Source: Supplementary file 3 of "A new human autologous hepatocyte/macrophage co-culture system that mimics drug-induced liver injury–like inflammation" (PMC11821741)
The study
The authors culture primary human hepatocytes, isolated from unaffected tissue of patients undergoing liver resection, together with macrophages at a 4:1 ratio. The macrophages are either primary hepatic macrophages from the same liver sample (CoC1) or M0 macrophages derived from the THP1 cell line with PMA (CoC2). The cultures are later used to study drug-induced liver injury.

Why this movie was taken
It is one of a group of time-lapse files (2 to 5) cited for the basic description of the two co-cultures. The file has no descriptive caption, so it is unsure whether this one shows CoC1 or CoC2, and which donor; drug treatment is not indicated. It is a single-panel, transmitted-light, greyscale movie with no fluorescent marker. Red graphics are drawn over the image in at least some frames; they look like a tracking overlay, but the paper text does not explain them. There are 120 frames; frame interval, total duration and scale are not given.

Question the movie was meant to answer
What do the cells in the co-culture look like, how are they arranged, and how does each behave over time?

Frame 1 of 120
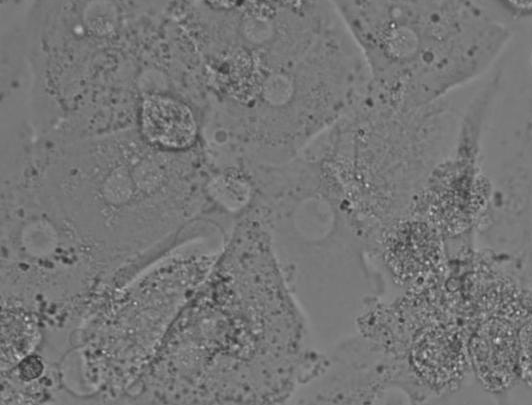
This culture pairs primary human hepatocytes, which handle metabolism, bile and drug detoxification, with macrophages, which in liver patrol the sinusoids, clear debris and release cytokines that alter hepatocyte function. The study later uses the pair to model drug-induced injury; here the question is how each cell type settles and behaves, with no drug indicated.

The hepatocytes have mostly attached and flattened into broad, thin sheets that meet along fine borders. One spread cell holds two adjoining round nuclei, a common hepatocyte trait, and many contain dark granules that are probably lipid droplets, lysosomes or lipofuscin. Other cells remain thick and packed with granules, clustered together; they may be hepatocytes that have spread less, or stressed ones, and a still frame cannot separate these. Smooth, clear spheres among the cells could be nuclei of very thin cells or membrane blebs.

A compact, high-contrast cell sits over the junction between spread neighbours, its sharp rim showing that it is thicker and less spread than they are. It could be a macrophage, but it is nearly two hepatocyte nuclei wide and packed with granules, close to the thick cells in size and texture, so a rounded, poorly spread hepatocyte fits at least as well. Whether it crawls, probes or engulfs material will be the useful test, and its shape cannot tell us whether this is CoC1 or CoC2.

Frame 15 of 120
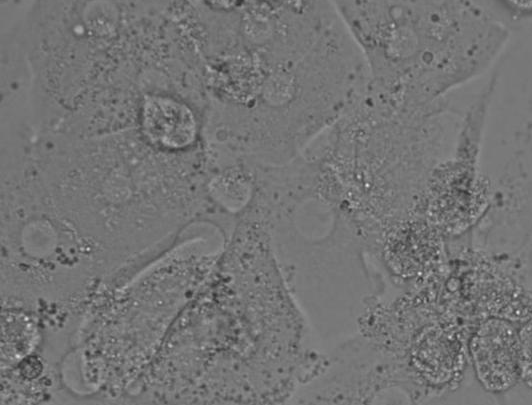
The hepatocytes are holding their positions and contacts while their interiors keep moving. Borders between the spread cells barely shift, but dark granules in the thin cytoplasm regroup, as in the cluster beside the clear sphere at the left edge. That is probably motor-driven transport of lysosomes and lipid droplets along microtubules, and it indicates that these cells are metabolically active.

The thick, granule-packed cells also stay in their group, but their outlines change gradually. The uppermost gains a smooth, sharp margin along its outer lower side, and the lower ones show crisper contours. Their cortex may be tightening or their edges remodelling. The paired nuclei in the spread hepatocyte fade over the same interval, so a slight focus shift could explain part of this.

The compact macrophage candidate reorganizes its contents into coarser patches but does not crawl or visibly engulf anything. This leaves its identity open, since adherent macrophages can be sedentary. The clear spheres mostly keep their size and place, which argues against rapidly cycling blebs.

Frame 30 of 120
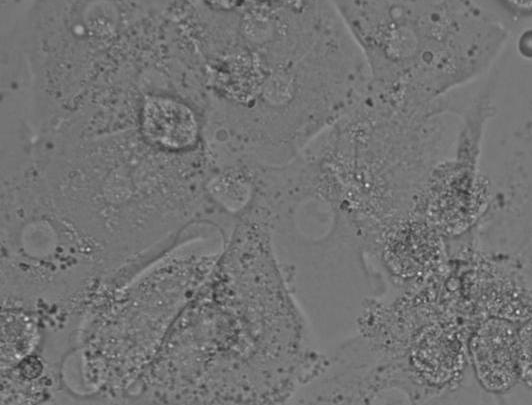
The clearest activity is in the tapered process that the uppermost thick, granule-packed cell extends along its spread neighbour. Its far end is remodelling: the thin outer edge that ran on toward the neighbour's corner loses definition, and by now short, fine projections stick out sideways where the strand fans into the sheet. Actin probably drives this, with old attachments releasing while small filopodia or retraction fibres form. The granule-filled base stays put, so the cell is adjusting its edge rather than migrating. The smooth lower margin I noted on this cell has become shorter and less distinct, so it was not a lasting tightening of the cortex.

The hepatocyte borders and clear spheres otherwise hold. The compact cell shifts its internal texture but remains at its junction without crawling or engulfing anything. Beyond the upper spread hepatocyte, a smooth, strongly refracting sphere about as wide as a hepatocyte nucleus bobs in and out of view from around frame 19. Its jitter shows that it is not firmly attached, so it is probably a floating droplet, large vesicle or rounded, detached cell.

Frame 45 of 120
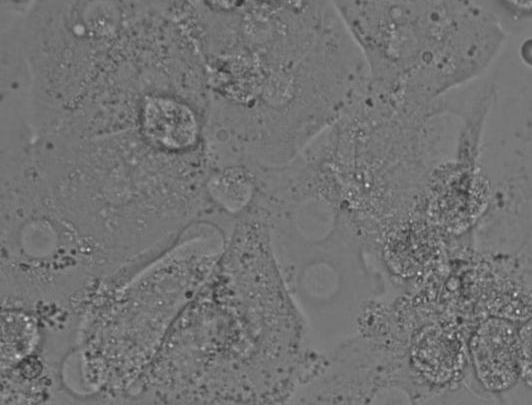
A clear sphere drifts in and settles over the smooth, granule-poor area between the triangular hepatocyte and the thick cells, just below an older sphere of slightly larger size. It is absent until about frame 42, then arrives as a blurred disc already near its full width, shifts across the area and gains a sharp outline within about three frames. A bleb would be expected to swell from a small bulge at one membrane site; arriving nearly full-sized, blurred and moving suits a floating vesicle, or a bleb shed by another cell, sinking into the plane of the sheet. The older sphere stays fixed and shows faint internal patches, so it may instead be the nucleus of a very thin cell.

The uppermost thick cell loses the short side projections on its process early on, and a thin edge again runs toward its neighbour's corner. The projections were therefore brief, and the process itself is stable.

The compact cell stays put, with no visible engulfment.

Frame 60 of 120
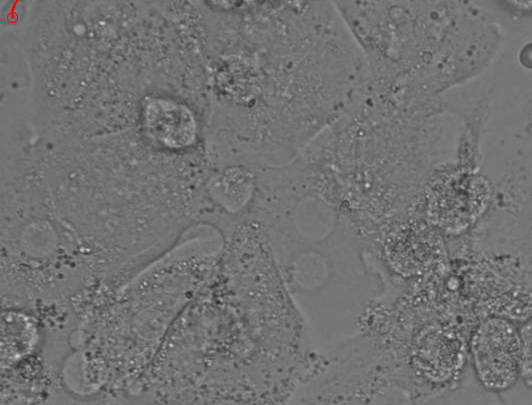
The upper spread hepatocyte is drawing in its pointed outer corner. This corner crept inward until now, but over this interval it withdraws by about a fifth of a nucleus width and begins to round off, while the straight inner margin on the cell's other side holds. Local loss of adhesion with cortical tension pulling the corner in is the likely cause. The rest of the hepatocyte sheet is stable.

Beside the base of the uppermost thick cell's process, a clear, irregular bulge swells within a frame or two at about frame 47 and is gone by the end. That is how a bleb behaves when actin rebuilds beneath it and pulls it back, and one such event is not the widespread blebbing of a dying cell. A small clear sphere beside the large one on the outer flank of the elongated cell gains a sharper rim, but its faint outline was there from the start. An oval nucleus becomes visible in the same elongated cell, so a gradual focus change may explain both.

The sphere that settled last interval slides early on toward the triangular cell's border, then stops, so it is not firmly anchored.

The compact cell remains sedentary. From frame 47 the overlay tracks an object entering beside the granule-rich spread hepatocyte; a faint, rounded rim moves with it and then slows, which could be a migrating cell, but too little is resolved to identify it.

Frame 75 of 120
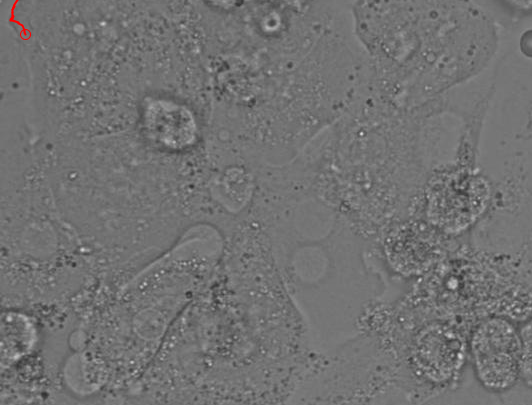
The upper spread hepatocyte now releases its inner margin as well. This border ran straight past its neighbour until about frame 67, then draws inward over the next several frames by roughly a third of a nucleus width and becomes bowed, while granules inside it shift the same way and the cell gains contrast against the sheet. This suggests sudden local loss of adhesion followed by actomyosin contraction, which thickens the cell as its area shrinks. The outer corner, which began to withdraw earlier, keeps rounding, although the lower part of the outer margin holds. The cell is therefore contracting from two sides, which could be ordinary remodelling or early detachment.

At about the same time a small round body slips over the neighbouring hepatocyte within about four frames, sharpening into a bright ring with a dark centre, and then stays. It did not form there: it is probably a droplet, shed vesicle or rounded fragment settling on the sheet, and it shows no crawling that would suggest a macrophage.

The tracked object pauses, then turns at about frame 70 and advances inward two to three times faster. Stop-and-go movement would suit a crawling macrophage, but its body remains unresolved. The compact cell stays at its junction.

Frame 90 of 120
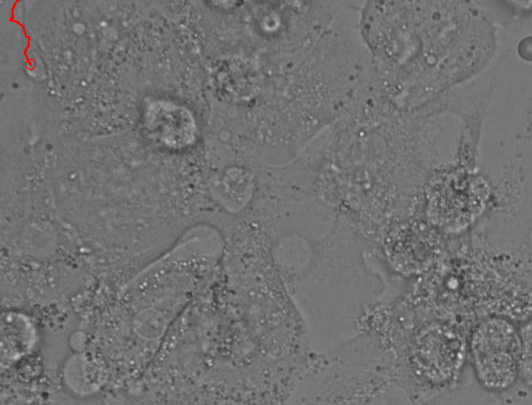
The tracked object now behaves like a crawling cell. It keeps advancing along the margin of the granule-rich hepatocyte beside it, speeding up near the end, when a pale, rounded tip with a fine rim emerges just ahead of the tracking mark. That suits a thin, actin-driven leading edge. Its persistence makes a motile macrophage my preferred reading, although another non-parenchymal cell is possible and most of its body remains unresolved.

The upper hepatocyte continues to withdraw its inner margin, which is now bowed and sharper. From about frame 78 a fine strand trails from its upper end to where the edge used to lie, probably a retraction fibre still attached to the substrate or neighbour. The outer corner also keeps drawing in, slowly, so the cell is contracting overall while its lower outer margin still anchors it.

The clear sphere that drifted in earlier resumes its slide, gradually crossing about half its width to reach the triangular hepatocyte's border, which favours a loose vesicle or shed bleb. The older sphere stays put but has become very faint, as have the paired nuclei of the binucleate cell, while granules turn from dark to bright; this points to a changing focal plane rather than loss of structures. The compact cell remains sedentary.

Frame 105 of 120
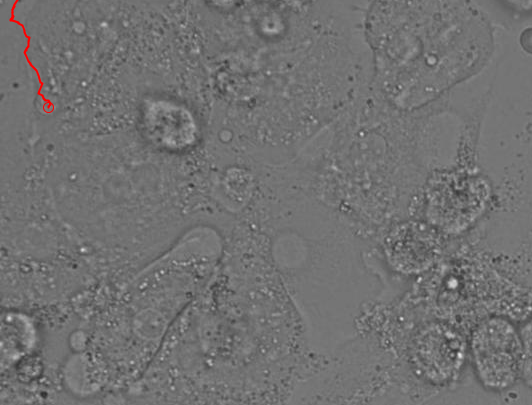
The tracked cell changes from steady travel to local probing. It first moves quickly along the granule-rich hepatocyte's margin, then around mid-interval the track kinks sideways and its advance slows to about half, with short, irregular steps near that hepatocyte's lower corner. A fine-rimmed, pale outline roughly as wide as a hepatocyte nucleus now surrounds the mark, so the cell is far smaller than the spread hepatocytes and has few visible granules. Crawling cells often pause like this while competing actin protrusions settle a new direction, and the hepatocyte borders may be guiding it. This strengthens the motile macrophage reading, but I see no engulfment and its rear is still hard to follow.

The binucleate hepatocyte's two nuclei become visible again around the same time, now darker than their surroundings, and a neighbour's nucleus sharpens too, so their earlier fading was a focus change rather than nuclear loss.

The upper hepatocyte's inner margin draws in only slightly further, and its outer corner likewise. The fine strand at the upper end of the inner margin persists and another has appeared below it. These are probably retraction fibres that keep the withdrawing edge tethered. The compact cell stays in place.

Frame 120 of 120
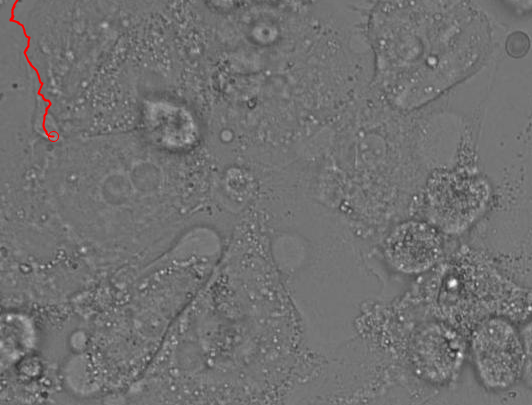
The tracked cell stops probing and travels again, and most of its body is now outlined: a pale, elongated, teardrop-like cell, narrower than a hepatocyte nucleus and somewhat longer than one, with the mark near its leading end. It heads past the granule-rich hepatocyte's lower corner in uneven steps, fastest around mid-interval. At the very end it bends inward and stops about one nucleus width short of the fine line where that hepatocyte borders the binucleate one. That line was there from the start and leads to the compact cell, so the crawling cell may be following hepatocyte edges, as I suggested, but one turn cannot distinguish that from chance or chemotaxis. Small size, few visible granules and sustained, redirected crawling favour a motile macrophage, although another small non-parenchymal cell is possible. It engulfs nothing visible.

The compact cell never leaves its junction. With its hepatocyte-like size and granules it is more likely a poorly spread hepatocyte than a macrophage, though a sedentary macrophage is not excluded.

The hepatocytes keep their arrangement. The binucleate cell's nuclei and the middle thick cell's rim sharpen together, probably a focus change rather than rounding. The upper hepatocyte's withdrawal has almost stopped, and the fine strands along its inner margin persist, plausibly retraction fibres that still tether it. Without markers, the movie still cannot separate CoC1 from CoC2.

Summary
Primary human hepatocytes form an adherent sheet that holds its arrangement for all 120 frames, while organelles, a few cell edges and one motile cell stay active within it. Their granules keep regrouping, probably by motor-driven transport, and some cells, including a binucleate one, remain broadly spread beside a cluster of thick, granule-packed cells. Small edge projections come and go on the uppermost thick cell's process (frames 15–45), and one bleb-like bulge swells and collapses at its base (frames 47–60). Loose bodies drift in and settle on the sheet; one clear sphere arrives at frames 42–45, then slides to the triangular hepatocyte's border by frame 90. An upper hepatocyte contracts from two sides: its outer corner withdraws most clearly from frames 45–60, its inner margin from about frame 67, leaving fine strands that persist to the end. A tracked cell, probably a macrophage, enters at about frame 47, pauses, advances along a hepatocyte margin, probes around frames 98–105, then travels on and turns by frame 120. The compact cell never leaves its junction and is more likely a poorly spread hepatocyte. A slow focus drift makes granules turn from dark to bright and nuclei fade or reappear. I saw no engulfment, division or clear cell death.

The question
This movie answers it partly. It clearly shows hepatocyte form and arrangement: thin, bordered, granular cells, one binucleate (frames 1 and 120), beside clustered thick cells. The sheet is largely stable (compare frames 1, 60 and 120), with slow contraction of one cell (frames 45–120). Macrophage behaviour rests on one cell: the tracked cell shows stop-and-go crawling along hepatocyte edges (frames 47–120), and by frames 108–120 it is outlined as a small, pale, elongated cell. Other movies of the same paper mark similar small crawling cells, while compact granular cells stay put. Without markers its identity is not proved, nor can CoC1 be separated from CoC2. Without a frame interval or scale, speeds cannot be given.

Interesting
1. The crawling cell stays near hepatocyte margins and turns close to a border (frames 70–120). Borders might guide macrophage patrol through contact, stiffness or secreted cues. Confidence is low, from one track. In rat liver cultures, Kupffer cells are motile, but small telocyte-like cells also move along hepatocyte borders [PMC13511627]. Label macrophages (CD68), telocyte markers (CD34, PDGFRα) and hepatocyte membranes, track many cells and compare their paths with randomized ones.

2. One clear sphere drifts in nearly full-sized, settles, slides, then rests beside a hepatocyte (frames 42–120). Released vesicles or shed blebs could reflect isolation stress or carry signals to macrophages. I am confident it arrives and moves, but unsure what it is. Use a membrane dye and annexin V to identify it, and an actin reporter to find which cells shed such bodies.

3. A single hepatocyte withdraws its outer corner and then its inner margin while its neighbours hold (frames 45–120). This could be normal remodelling or early detachment. I am confident of the withdrawal and its order, not its cause. Image paxillin, E-cadherin and a viability dye for longer, with and without macrophages, and test ROCK inhibition.

